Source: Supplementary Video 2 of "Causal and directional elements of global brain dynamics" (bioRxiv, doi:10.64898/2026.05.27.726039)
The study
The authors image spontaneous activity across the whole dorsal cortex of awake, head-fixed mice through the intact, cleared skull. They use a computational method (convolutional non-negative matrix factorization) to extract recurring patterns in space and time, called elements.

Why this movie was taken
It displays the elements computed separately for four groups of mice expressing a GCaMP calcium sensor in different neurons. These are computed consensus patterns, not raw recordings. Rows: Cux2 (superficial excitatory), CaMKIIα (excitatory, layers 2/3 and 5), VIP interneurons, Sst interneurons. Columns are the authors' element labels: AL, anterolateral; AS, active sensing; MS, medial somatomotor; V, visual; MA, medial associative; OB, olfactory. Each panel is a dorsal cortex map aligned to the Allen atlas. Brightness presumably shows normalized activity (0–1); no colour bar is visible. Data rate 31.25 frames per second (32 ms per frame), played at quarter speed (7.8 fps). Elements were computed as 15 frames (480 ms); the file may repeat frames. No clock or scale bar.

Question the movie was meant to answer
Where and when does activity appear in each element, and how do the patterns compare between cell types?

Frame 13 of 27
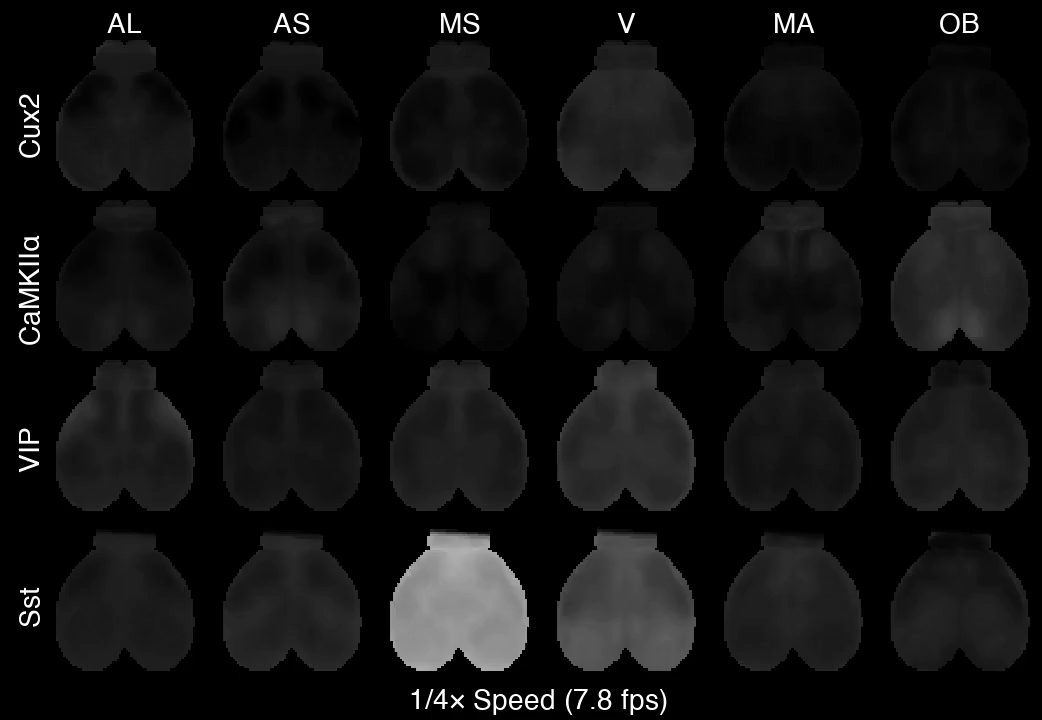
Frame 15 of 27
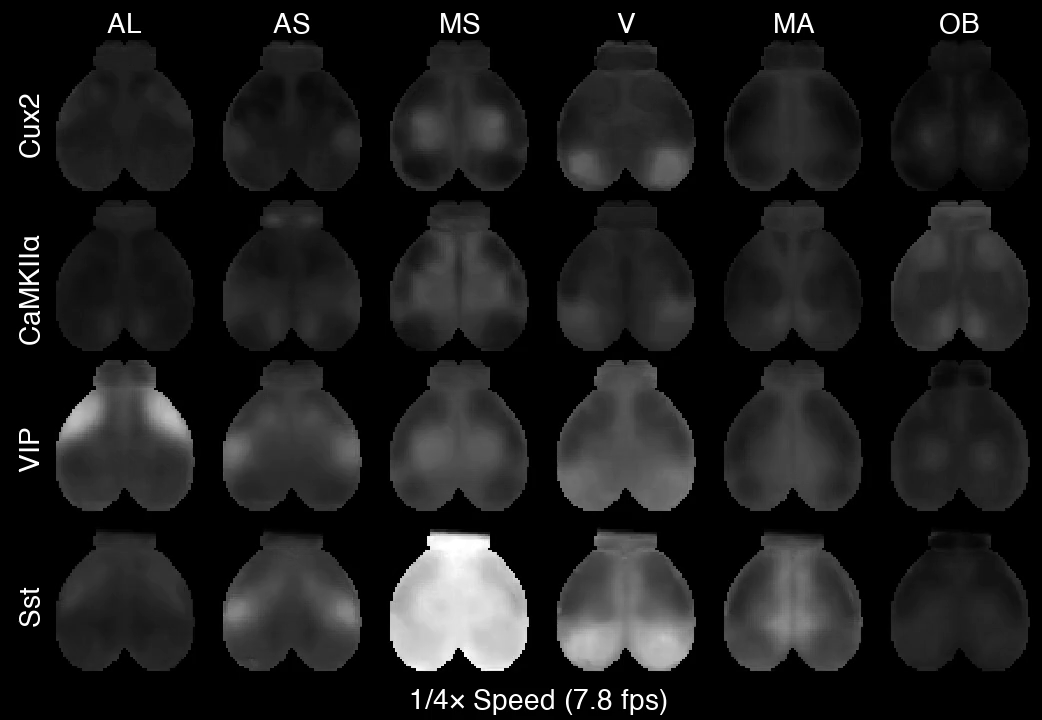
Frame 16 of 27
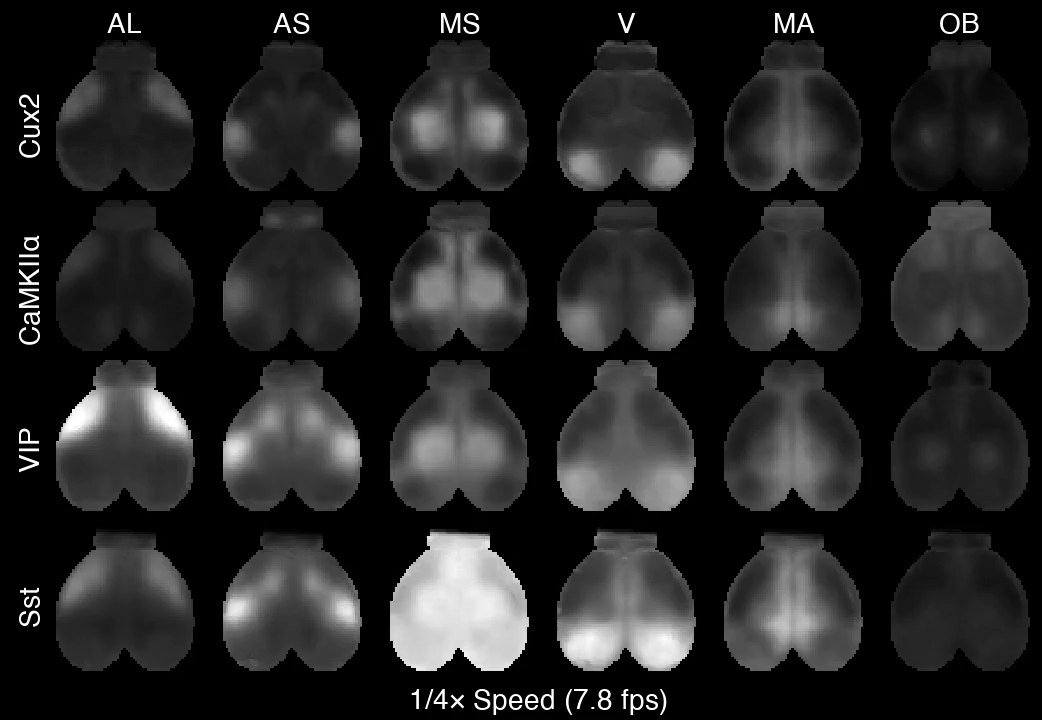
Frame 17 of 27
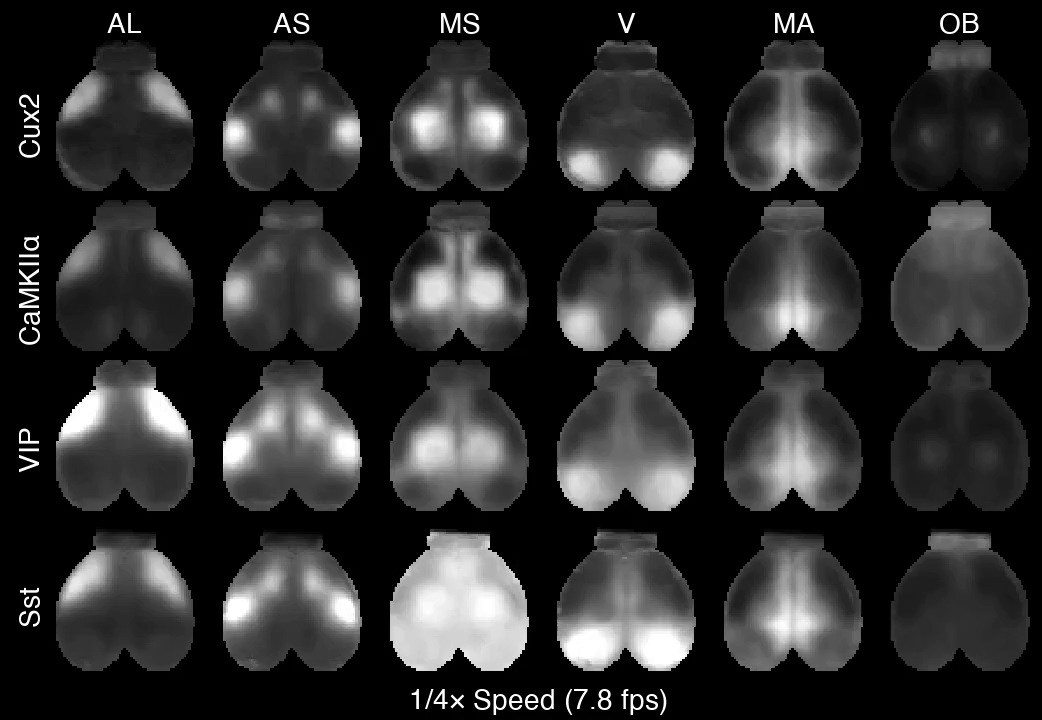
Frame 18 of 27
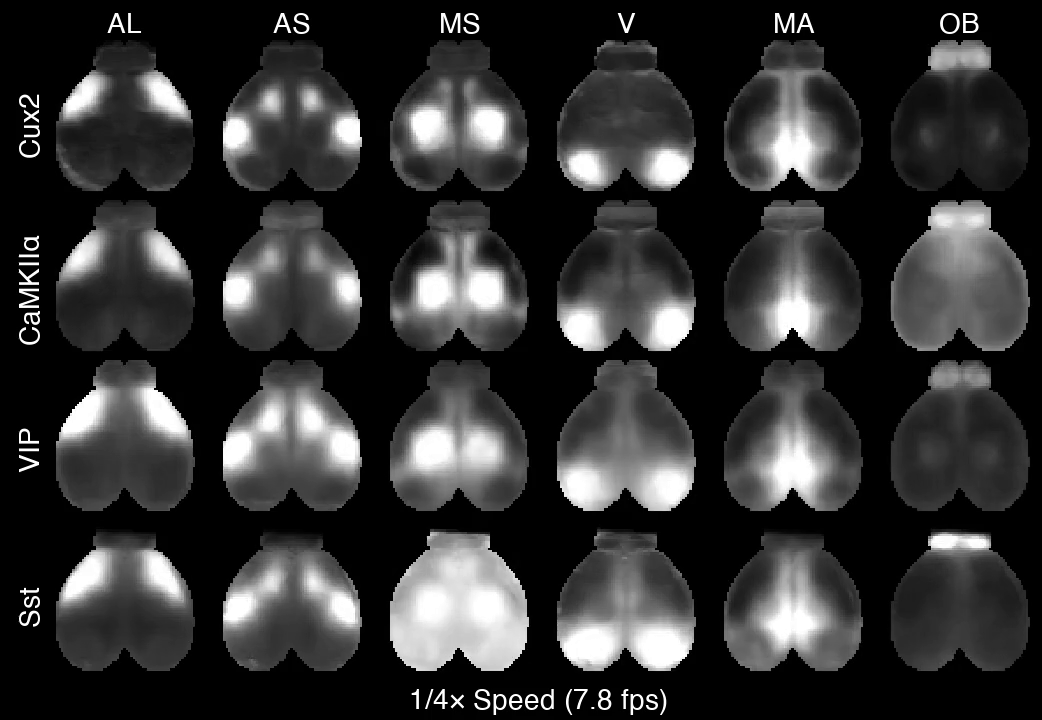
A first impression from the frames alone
Sst cells alone show a sustained cortex-wide plateau beneath the local limb patches. Seen: Sst activity in MS is already high at frame 13, stays near maximum across cortex and bulb through frame 26, and falls in one step at frame 27. The paired somatomotor patches rise on top of it from about frame 17. No other class shows such a plateau in MS. Inference: a global Sst state, such as locomotion or arousal, may accompany somatomotor events and last longer than the 480 ms window, since it is cut at both ends. Blood-flow, motion or optical signal could look the same, and inclusion of the bulb makes that a serious alternative.

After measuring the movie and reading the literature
Glowing Sst background is probably a baseline artefact
In 1 of 24 computed patterns, the limb-area pattern of Sst inhibitory neurons, the whole brain surface glows for almost the entire clip; this is most likely the constant offset added to make the data non-negative, although a real brief brain-wide Sst event hidden in it cannot be excluded.

The decisive tests, refitting the raw Sst sessions without an offset and comparing mice or GFP controls, cannot be run from this movie, so the cause below is inferred.

Sst interneurons respond to movement and arousal, so a cortex-wide Sst glow beneath the limb patches would be attractive biology. The glow is in the pixels: the median grey level is 213-223 over frames 15-25, then 216 and 62, with at most 11% of pixels saturated. It occurs in 1 of 24 panels here, 0 of 24 in the drug movie and 0 of 20 in the voltage movie; neither of those contains Sst mice.

A lasting biological state is poorly supported. Recordings were filtered to 0.5-4 Hz, shifted by the dataset minimum, rescaled to 0-1 per pixel, and then factorized. The filter passes under 1% at 0.25 Hz, while the shift puts a constant positive level everywhere, bulb included. The last-frame fall scales all cortex almost equally (0.289-0.299 interquartile), and steep last-frame falls occur in 12 of 24 panels, so the edge looks like window truncation, not activity ending.

In a toy factorization of data with no global event, scaled as in the paper, a full-window background appeared in 0 of 6 runs at weak regularization, 2 of 4 at intermediate and 8 of 8 at stronger settings. Rectified data never gave one. The toy thus shows that the offset can make a plateau, but not why it should fuse with MS in Sst; it did not reproduce that fusion, and its plateau was rougher. Adding a brief global event gave a plateau in 4 of 4 scaled runs, so a short Sst event, blood flow or motion may be hidden in the panel. The bulb's swing from 127 to 239 also shows it is not a pure constant.

The paper plots the plateau in Extended Data Fig. 3g, nearly white, while 3d shows patches on black. A 10-99 percentile rescaling leaves the surround near half scale. Flat grey elements also appear in other cohorts. Readers comparing cell types should know that this panel differs.

The nearest paper opened, the seqNMF method (PMC6363393), warns that preprocessing shapes the factors. Work on Sst arousal finds effects that differ by area (PMC10216262), unlike this sheet. What remains worth a raw-data check is whether the bulb and anterolateral dips below the map median near the patch peak are neural.

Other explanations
(a) Offset plus a real brief (0.5-2 Hz) global Sst event locked to MS, ~10%: scaled toy gave a full-window element in 4 of 4 runs, rectified toy only brief bumps; not separable from the main explanation with this movie. Its duration would still be an artefact. (b) Offset plus shared blood-flow, motion or illumination residue, ~10%: would include the bulb and be stronger in a dim line; 405 nm regression was used, no GFP control was found; same limits as (a). (c) Real state outlasting the 480 ms window, the first reader's reading, ~4%: MS events go with larger pupil and running, but in Cux2 mice; against it, the 0.5 Hz high-pass and 0 of 5 rectified bout runs giving a plateau; the one scaled bout run gave none either. (d) Display saturation alone, ~1%: at most 11% of pixels clipped. One mouse or few sessions dominating could combine with any of these; N=3, no per-mouse map.

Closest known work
PMC6363393 (seqNMF, eLife 2019; opened): nearest. Same algorithm; notes that subtracting the mean introduces negative values, and recommends divisive normalization or subtracting an NMF fit with non-negative residual. It does not describe a flat whole-map widefield element. PMC10216262 (Khoury 2023; opened): Sst neurons rise strongly with arousal in parietal cortex, mixed in auditory cortex; two-photon, two areas, not a uniform dorsal sheet. PMC5030095 (search abstract only): Sst locomotion modulation in V1 depends on context. Left as new: only that this particular published Sst MS element carries a large pedestal. No paper reporting this plateau was found in the searches.

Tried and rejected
Saturation as cause (rejected). Repeated or spliced frames (none in frames 13-27). Subtracting the frame-wise median: correlation with other classes rose only slightly (0.48 to 0.57, 0.55 to 0.58, 0.54 to 0.56), weak because patches are clipped. Weak-regularization toy gave no plateau, 0 of 6. The first toy kept a single element, unlike the paper's ~30, so it is not relied on for the plateau. Filter step-response as proof that the last-frame fall is an edge effect: softened, since element lags are not themselves band-limited; the uniform ratio is the better evidence. Reproducing Ext. Data Fig. 3d by percentile scaling failed.

